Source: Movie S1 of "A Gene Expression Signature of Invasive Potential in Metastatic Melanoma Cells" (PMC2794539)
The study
The authors profile gene expression in a panel of human melanoma cell lines (NZM lines), grown mostly from the metastatic tumours of New Zealand patients. They sort the lines into two expression groups, called Motif 1 and Motif 2, and test in culture whether the groups differ in motility and migration.

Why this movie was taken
It is a representative scratch assay of one Motif 1 line, NZM09; a companion movie shows a Motif 2 line. Cells were grown to confluence in normal medium in a 6-well plate, scratched with a 200 µL plastic pipette tip and filmed on a heated stage on an inverted microscope. No fluorescent marker or drug treatment is described for this assay. There is a single panel. Filming for these assays ran over 3 days; the frame interval is not stated and no clock is printed. The printed scale bar is 500 µm.

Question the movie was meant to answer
How do NZM09 cells behave around the scratch over time, and how does the cell-free area change, if at all?

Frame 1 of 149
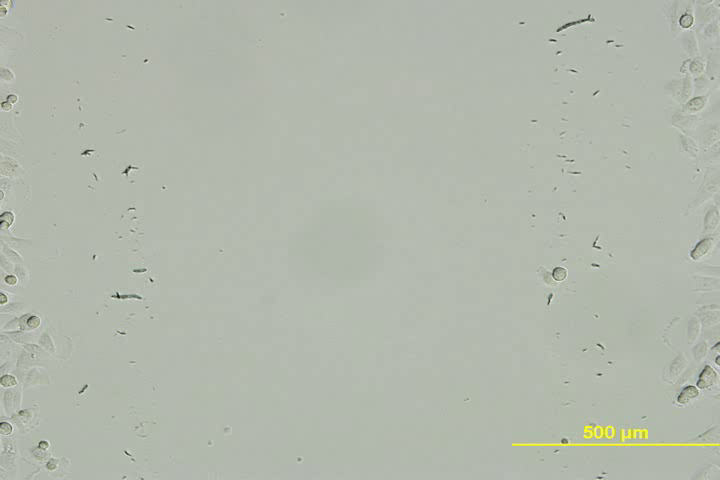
NZM09 melanoma cells have just lost their neighbours along a scraped strip, and the assay asks whether the survivors will fill it. Two banks of cells face each other across about 1.5 mm of bare plastic, judged from the scale bar, so closure would require each bank to advance some 700 µm, many cell lengths.

A cell at such an edge is released from contact on one side. In many adherent cell types it then extends an actin-driven lamellipodium, builds integrin adhesions beneath it and pulls its body forward by myosin contraction. Melanoma cells often do this individually, because many have weakened the E-cadherin junctions that hold melanocytes to keratinocytes. Over three days division could also add cells, so gap filling alone would not prove migration.

At this point the edge cells are mostly flat, pale and spread, some with thin, broad margins reaching onto the plastic, so they are attached and probably viable. Rounder, more refractile cells sit among them; these could be dividing, loosely attached or damaged by the tip, and one frame cannot say which. One small isolated group, a round cell beside a flatter one, remains inside the gap. The dark flecks are probably tip scoring or debris, useful as fixed landmarks if they stay put. No movement can be judged yet.

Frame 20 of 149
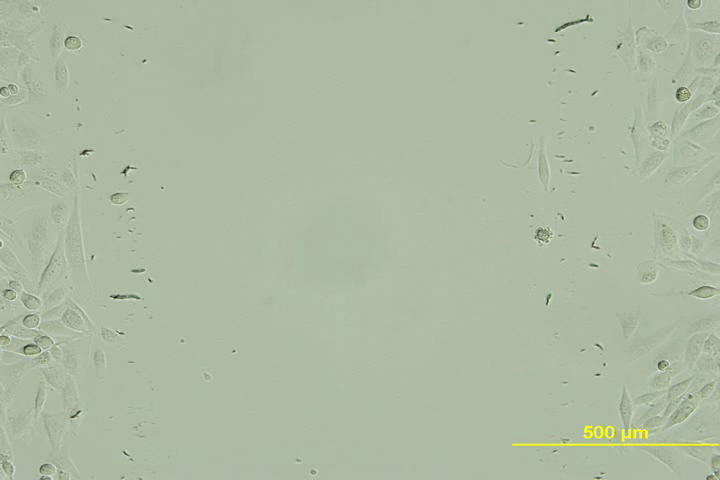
NZM09 cells on both banks are migrating into the gap, with each uneven front roughly 100 to 150 µm further in. If the movie spans the full three days, that is about nine hours' travel. Cells have moved as a loose set of spindle and flat shapes with spaces between them, fitting individual crawling with weak cell-cell adhesion rather than a sheet. Some lead cells lie along the edge instead of pointing across it; one has stretched to about 300 µm parallel to the scratch, so direction is not strictly inward.

Most dark flecks stayed put, but one near the left bank was displaced once a cell reached it, so it was loose debris, pushed or pulled by the cell.

The isolated pair was viable: its round cell spread, and two spindle cells appeared. One now seems to have rounded up with a knobbly outline, either blebbing before death or preparing to divide. Round doublets at the edges suggest some division, but spreading and crawling probably explain most of this early advance.

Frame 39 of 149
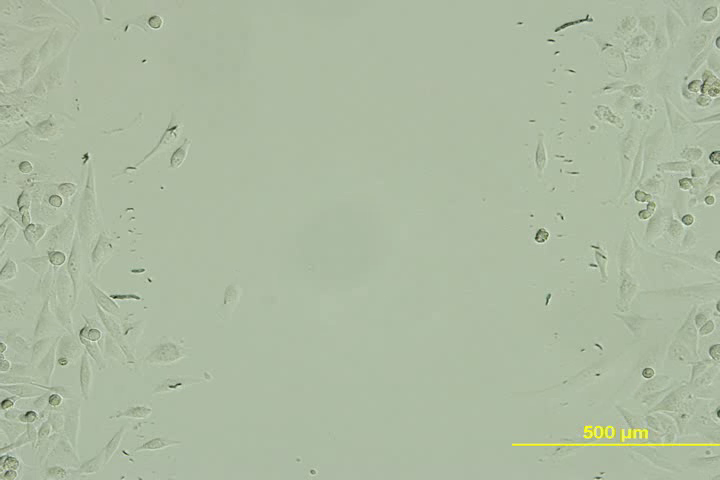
NZM09 cells are now breaking away from the left bank and crawling into the gap singly or in loose pairs, with the furthest about 300 µm ahead of the earlier front. The right bank advances less, mostly as thin processes and a few spindle cells. A dark fleck that travels with one left-hand cell acts as a crude tracer: it moved steadily inward by about 230 µm, or roughly 25 µm/h if filming spans three days, which is genuine crawling. Weak cell-cell adhesion probably allows these departures. The furthest cell is faster: it slipped out from behind a spread edge cell and covered about 215 µm in five frames, near 90 µm/h on the same assumption, before turning along the scratch.

The long edge cell still lies parallel to the scratch, so free space alone does not orient every cell.

Round doublets appear and disappear behind the left front, suggesting divisions that add cells. In the isolated group, the knobbly cell shrank and darkened in place without dividing, favouring death; its spindle neighbour hardly moved.

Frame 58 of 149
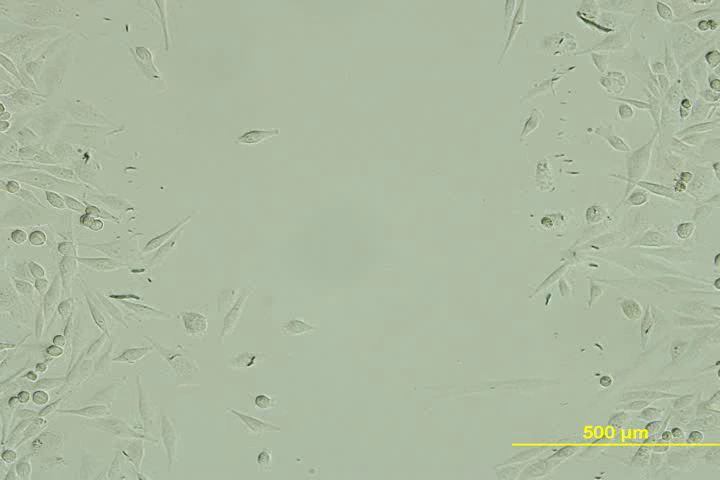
NZM09 cells keep filling the gap by individual crawling, and speed and direction now vary widely between neighbours. One cell left the left edge, overtook a nearly stationary spread cell and became the deepest invader, covering about 450 µm inward, roughly 50 µm/h if filming spans three days. The fleck-carrying cell, steady earlier, advanced about 240 µm and then backed up by some 70 µm, while another fleck-bearing cell crawled along the scratch. These reversals and sideways runs suggest a persistent random walk. Net entry then probably comes from cells spreading out of a crowded bank, with contact inhibition perhaps helping, rather than from a fixed inward cue.

The right bank has caught up somewhat, moving in about 150 to 200 µm as spindle cells and one very long, thin cell. The knobbly cell now lies against or within a flattened cell, so it may have respread or a neighbour may be covering or engulfing its remains; its death is less certain. Round pairs in the left bank fit continuing division.

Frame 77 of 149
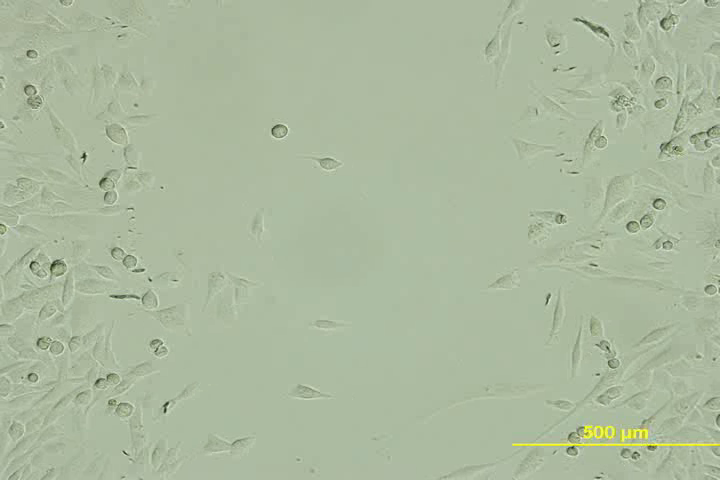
NZM09 cells are now dividing inside the gap while crawling back as readily as forward, so the cell-free strip narrows little. The deepest left-hand invader rounded into a doublet, then two spindle daughters separated: one hovered near the birth site, while its sister crawled about 240 µm, mostly along the scratch. This fits mitotic rounding, as cells loosen their adhesions, then respreading without lasting cell-cell attachment.

The fleck-carrier divided too: it rounded, became a doublet, and its two spindle daughters, one holding the fleck, backed about 130 µm toward their bank. A spindle cell from the left edge advanced about 440 µm, then stalled with several protrusions, as if competing fronts pulled against each other, and retreated somewhat. A lower invader went in and then pulled back nearly 200 µm. Fixed flecks stayed put, so these are real reversals, strengthening the random-walk reading.

Another invader rounded and cleaved raggedly into a doublet; within one frame the pair gave way to a single round body about 150 µm away, nearly as large as the mother. It probably slid while loosely attached, with one daughter over the other or the furrow regressed. The right front gained only modestly.

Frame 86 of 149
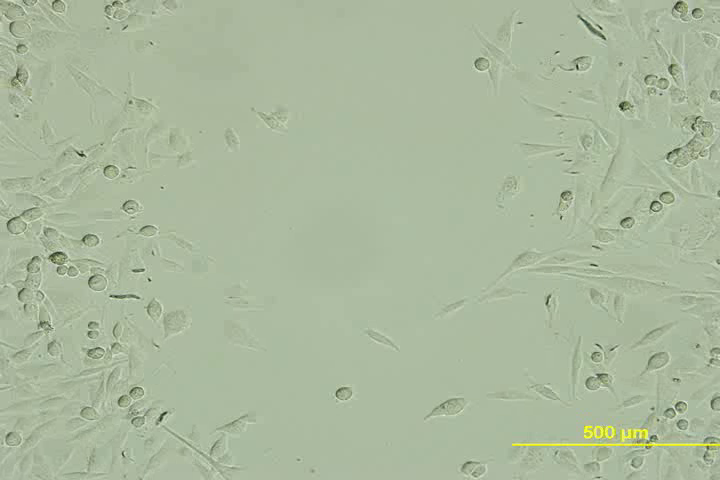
NZM09 cells are dividing on both sides of the gap, and the daughters go back to crawling within a few frames, so proliferation now seeds the strip as well as migration. The leading right-hand cell rounded into a doublet, then probably gave the two spindle cells now extending that front about 130 µm. In the left group, a flat cell rounded, showed a line across it, probably its metaphase plate, was a doublet one frame later, then respread, a compact sequence of mitosis and re-adhesion. Another left-hand invader has just rounded and stayed round, so it may be entering division.

Direction stays loose. One mid-gap spindle returned about 300 µm toward the left bank, its neighbour crawled roughly 200 µm along the scratch, and a third went 130 µm deeper. The lone round body left by the upper doublet re-attached, elongated and is now a ragged, two-lobed shape, so it is viable and may hold both daughters. The long thin right-hand cell probably retracted into a shorter spindle. Such mutually cancelling paths leave most of the centre bare.

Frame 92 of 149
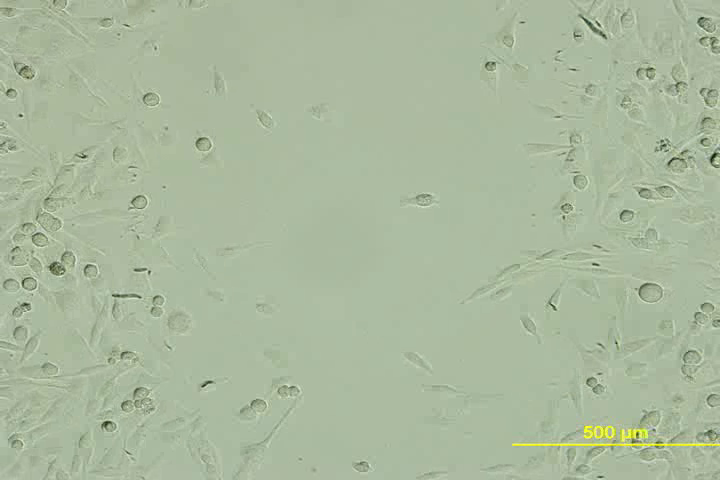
NZM09 cells are dividing in a cluster across both fronts, so this interval adds cells at the margins more than it closes the gap. On the right, a lower invader rounded, became a doublet and respread into spindles within about three frames, roughly 1.5 h if filming spans three days. The lead cell above also rounded, passed through a beaded stage and gave way to aligned spindles, probably division with cortical blebbing. A left-edge cell rounded and now sits as a doublet. The left-hand invader that had rounded earlier became a doublet, so it was in mitosis; the pair's sudden 100 µm shift toward the left bank was probably dragging or drift while loosely attached.

The two-lobed upper-gap body came apart into two spindles without rounding again, which fits daughters of the earlier ragged cleavage that had stayed stuck together.

Crawling continues: a ragged right-hand cell elongated and advanced about 200 µm inward, while a fleck-bearing left cell moved steadily inward by roughly 120 µm. One very large right-bank cell has stayed round for several frames without dividing, perhaps a polyploid cell delayed in mitosis, or swelling. The centre remains mostly bare.

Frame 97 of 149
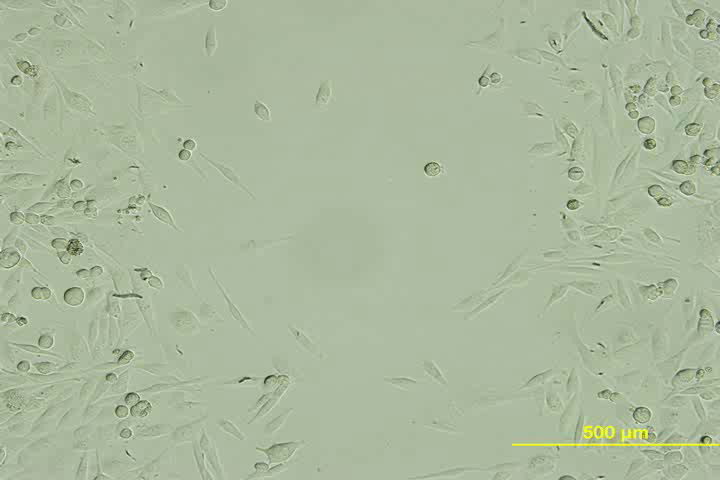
NZM09 cells are still dividing more visibly than they are closing the gap. One left-edge cell rounded, split and respread within about two frames, roughly an hour if filming spans three days. A deeper invader became a doublet, and an earlier doublet pair gave way to aligned spindles. The mid-gap spindle rounded, has stayed single and slid about 90 µm while round, so it may be in mitosis on weakened adhesions.

The very large right-bank cell finally gave way to several smaller bodies. This favours a delayed, perhaps multipolar, division over simple swelling, though breakup is possible. A left-edge cell, round throughout the preceding frames, gave way to small ragged bodies lying among fixed flecks, so untidy, blebbing cytokinesis and apoptosis both fit. Upper right, a dividing cell briefly appeared as three bodies, but a neighbour may have joined it.

The fleck-bearing cell advanced about 85 µm, then stopped on reaching the left spindle cluster, consistent with contact inhibition. The right front barely moved, and the centre remains mostly bare.

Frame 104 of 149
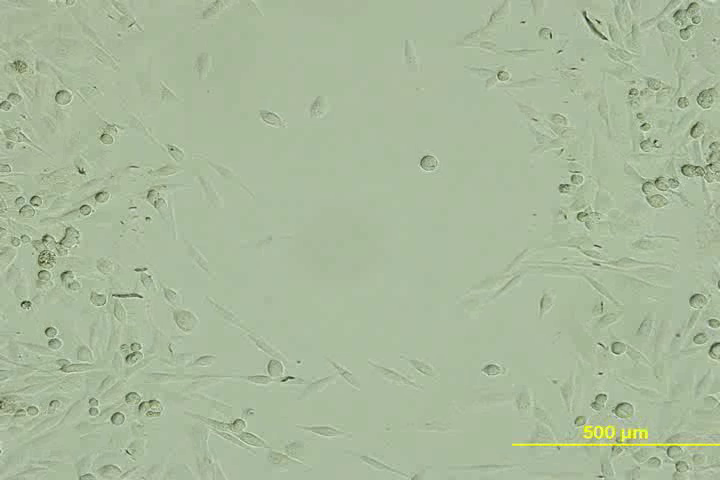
NZM09 cells keep dividing, but scattered crawling has now strung single spindle cells across the lower gap, almost linking the banks there without forming a sheet. The upper and middle strip stays largely bare, since its spindles drifted only tens of micrometres and the right front hardly advanced.

Mitotic timing varies widely. A large left-bank cell broke from round into about three bodies within one frame, possibly a multipolar division, although only two are easily followed before they respread. A neighbour stayed round for about five frames before becoming a doublet. The mid-gap cell is still round and undivided about ten frames after rounding, near 5 h if filming spans three days, so mitotic delay or weak attachment is likely. The ragged bodies at the left edge became two smooth round cells, which favours untidy division there over death. Another left-bank doublet became a knobbly cluster that persists, suggesting apoptosis or failed division.

The left-hand fleck moved roughly 100 µm further inward, so the stop at the spindle cluster was only a pause; contact inhibition, if it acted, was temporary, though another cell may now carry the fleck.

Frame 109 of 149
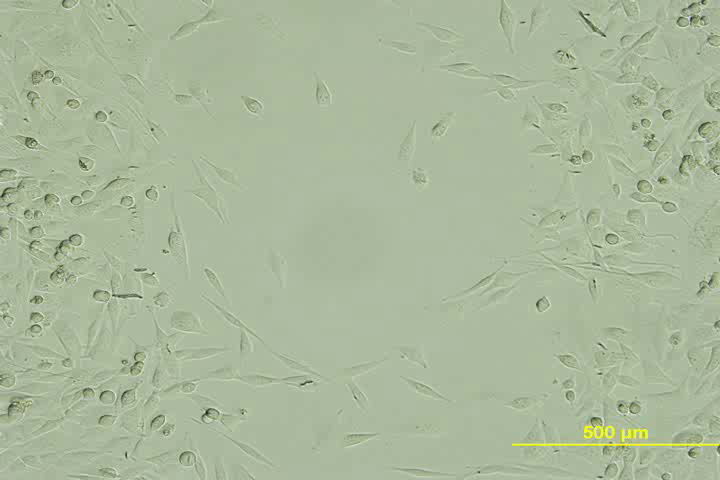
NZM09 cells are still dividing and scattering, and the solitary mid-gap cell has settled its own question: it was in a prolonged mitosis. After about twelve frames round, near 6 h if filming spans three days, it became a doublet, the daughters separated within a frame, and by now they sit about 125 µm apart and are respreading. That delay favours slow mitotic progression over simple weak attachment, and shows that division can seed the open strip.

A nearby spindle cell crawled roughly 200 µm along the scratch to reach these daughters, while a lower right invader rounded, respread and withdrew about 180 µm to its bank. Another lower-gap cell rounded for one frame and respread without visibly dividing, so rounding alone is not proof of mitosis. Upper right, spindles pushed in by roughly 200 µm.

In the left bank, a granular round cell became a ragged cluster, probably dying, and the earlier knobbly cluster persists. The centre remains largely bare.

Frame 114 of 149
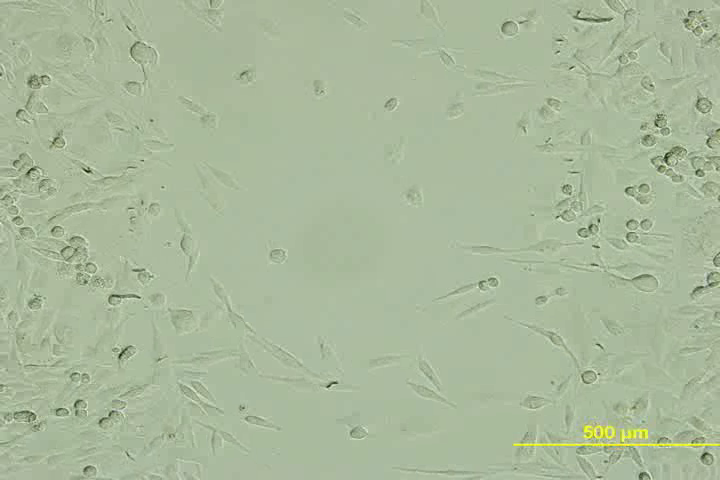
NZM09 cells are rounding and dividing inside the strip and along both fronts, so the gap gains cells faster than it loses width. Near the right front a diamond-shaped cell rounded, split and began respreading within three frames, roughly 1.5 h if filming spans three days. A left-edge cell likewise became two parallel spindles, and a leading right-hand spindle cell is now a doublet. Two gap cells that lay thin and spread have just rounded, possibly entering mitosis. Large cells in both banks rounded while keeping long tails, probably adhesive processes not yet retracted.

Crawling remains local: one compact cell, probably from the upper right group, went about 120 µm deeper, while the recent mid-gap daughters shifted only tens of micrometres. Two upper-gap cells contracted without dividing. Triplets in the right bank could be multipolar divisions or neighbours touching, and granular clusters persist in the left bank, so death probably offsets some proliferation. The centre is still mostly bare.

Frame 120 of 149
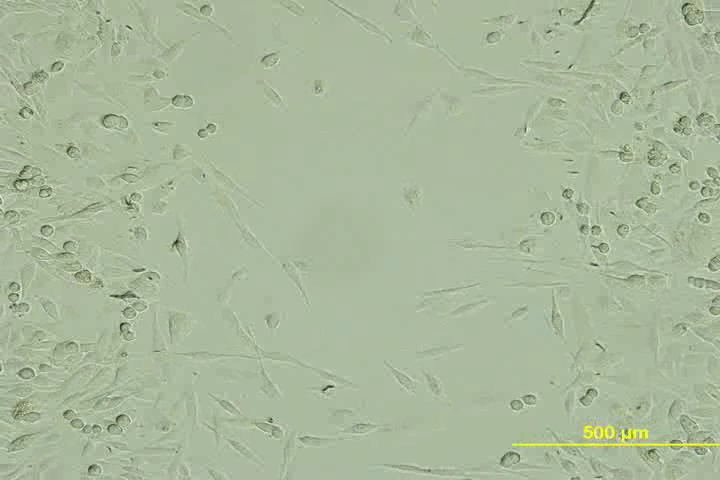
NZM09 cells are completing divisions in the strip while crawlers cross it in both directions. One of the two rounded gap cells was mitotic: it became a doublet, and its daughters respread about 120 µm apart within four frames, roughly 2 h if filming spans three days. The other respread into a spindle without dividing. The large tailed right-bank cell cleaved in line with its process, so a cell can divide here with part of its attachment probably retained. A left-edge doublet instead left one dark, spiky body, perhaps failed cytokinesis, death or overlapping daughters.

A compact upper-gap cell crawled steadily about 290 µm toward the left bank, around 100 µm/h on the same assumption; if it did come from the right, free crawling can span the wound. By now it has stretched into a spindle. Other slender spindles line up end to end across the top and along the left front, loosely linking cells without forming a sheet.

A right-bank cluster broke into granular fragments, probably apoptosis. The centre is filling slowly: cells now cover roughly 20 to 28% of the middle half of the strip, against 16 to 23% just before.

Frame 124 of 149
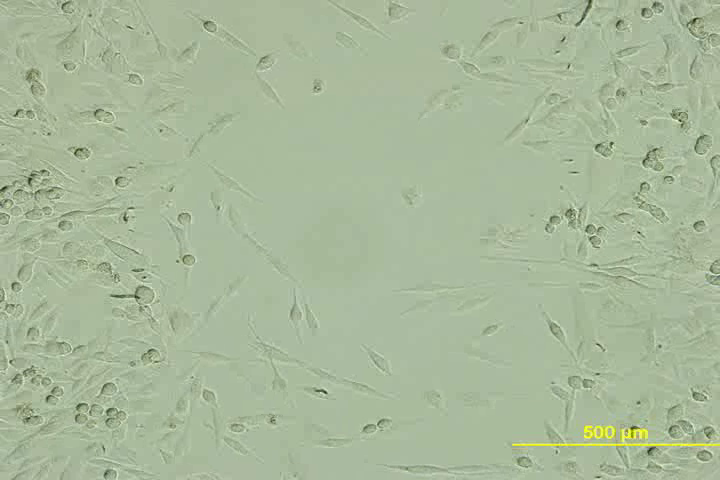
NZM09 cells are adding daughters along both fronts and inside the lower strip, while most crawlers hold position, so the bare centre hardly changes. A lower-gap spindle rounded within one frame, stayed round for another, then became a doublet whose halves are now separating. The tailed cell at the right front rounded fully, divided and began respreading with ragged margins by the next frame. Such quick re-adhesion probably leaves daughters where their mother stood, so division fills the margins without carrying them far.

The fast upper-gap crawler, now a thin spindle, has stopped beside a compact cell that was already there, and a second spindle from the left has reached the same cell. Contact may have halted the crawler, though earlier pauses were temporary. One lower-gap spindle still extended about 100 µm inward.

The dark spiky body at the left edge resolved into a spindle with a round cell at its tip, so overlapping cells now look likelier than death. Behind it, a large cell has just rounded, round doublets are accumulating, and granular debris persists, so division and probable death continue together.

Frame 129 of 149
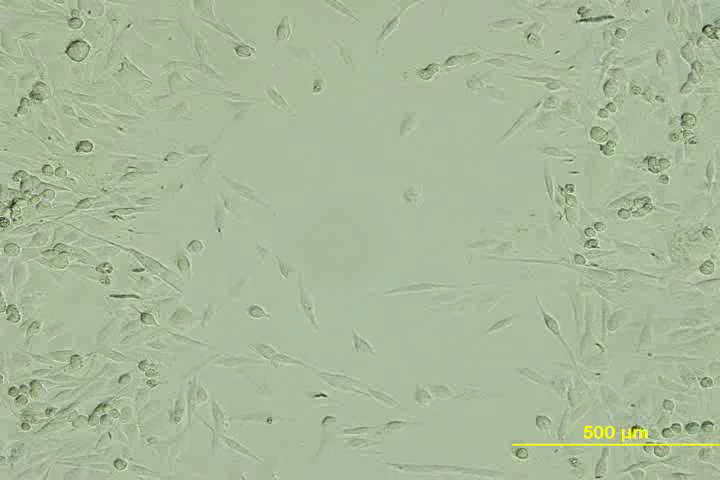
NZM09 cells are still dividing on both banks, and one unusually large left-edge cell now gives clearer evidence of abnormal mitosis. Still round, it showed a line across its middle, probably a metaphase plate or early partition, then within a frame gave way to several bodies. Round neighbours blur the count, but three or four bodies in the mother's place would fit multipolar division of a polyploid cell. Another very large cell has rounded deep in the left bank without yet dividing.

Ordinary division is quicker: at the top of the gap a spindle rounded, became a doublet and respread within about four frames, roughly 2 h if filming spans three days. The lower-gap doublet also respread into spindles beside its birth site.

The spindle that had been the fast crawler barely moved, but its compact neighbour left it and went about 80 µm along the scratch, so contact did not arrest that cell for long. An upper-right cell advanced some 100 µm inward, yet the centre gained little cover overall.

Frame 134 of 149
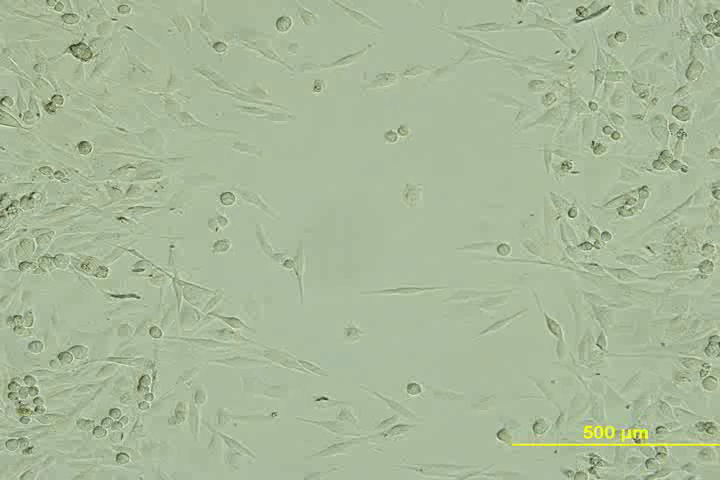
NZM09 cells are going from crawling to dividing within the gap, so cells that reach open plastic pause to make daughters there. A pale, flat cell that came in from the upper right front rounded and became a doublet one frame later, roughly half an hour if filming spans three days; its daughters still sit side by side. A second upper-gap cell rounded, split and respread about as fast, and the compact cell has now rounded. On the left front a spindle rounded, divided and began respreading within about four frames, while a cell just below has stayed round for at least five frames without dividing, so mitotic timing still varies. Cells in the lower gap and at the right front have newly rounded, possibly entering mitosis.

The very large cell deep in the left bank did not divide cleanly. It collapsed into a dark, ragged body that has persisted, favouring mitotic failure or death.

Round cells are accumulating in left-bank clusters, probably daughters slow to respread in crowded areas, though detachment could look similar. The lower spindle chain came apart or withdrew toward the left bank, yet cover of the middle half of the strip still rose to roughly 27 to 36%, so filling is picking up.

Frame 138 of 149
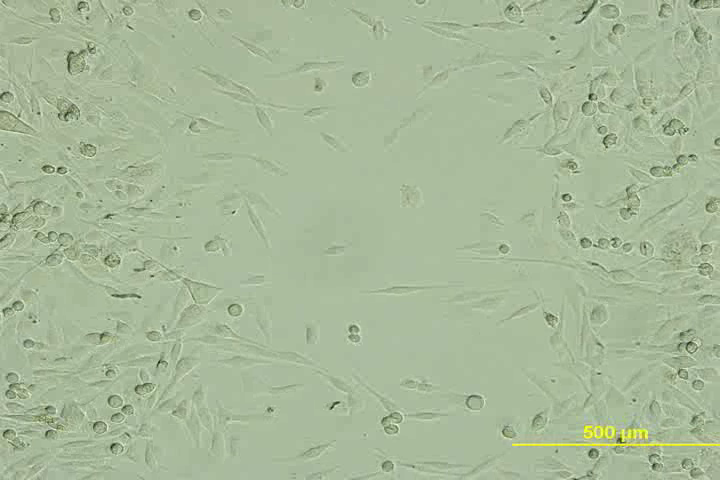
NZM09 cells that rounded earlier are now delivering daughters inside the gap, while siblings and neighbours crawl apart. The lower-gap cell became a doublet and is respreading within four frames, roughly 2 h if filming spans three days. A ragged mid-gap cell rounded and divided over the same interval, and the upper-gap doublet's daughters respread into spindles within a frame. A larger lower-gap cell rounded and one frame later showed about three lobes, perhaps a multipolar division, though a neighbour touches it. One left-front round cell split promptly, but the one below has gone about nine frames without dividing and now looks irregular, so it may be leaving mitosis undivided or weakly attached.

Crawling remains loosely directed: one spindle went about 100 µm deeper, its former neighbour slid some 150 µm along the scratch, and small upper-left spindles edged inward.

The grape-like left-bank cluster thinned to fewer round cells, which fits delayed respreading, though some may have detached. Dark ragged bodies persist nearby, favouring continued death. The lower spindles are again aligned end to end, and new daughters and crawlers bring cover of the middle half of the strip to roughly 30 to 40%.

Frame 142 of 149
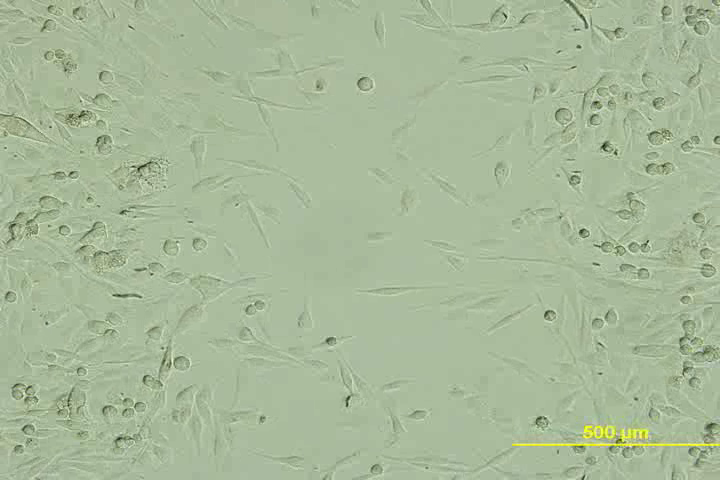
NZM09 cells are sending single crawlers further across the gap, while mitosis and probable death continue together. Two mid-gap spindles moved steadily about 100 and 135 µm away from the left bank, roughly 50 to 70 µm/h if filming spans three days, and another spindle now faces them from the right. Scattered cells therefore cross the centre and cover roughly 33 to 45% of the middle half of the strip, with bare stretches between them shortening.

The lower-gap round cell became a doublet and its daughters flattened almost at once. By contrast, daughters in a crowded left-bank cluster remain round. A left-front round cell passed through a knobbly stage before becoming a doublet, probably cortical blebbing, so an irregular outline alone does not mean death. The long-rounded cell above it became smooth again but still has no clear division; its new round companion is probably a neighbour.

Deeper in the left bank, a large flat cell shrank into a ragged, granular body and an older knobbly cluster crumbled, both favouring death.

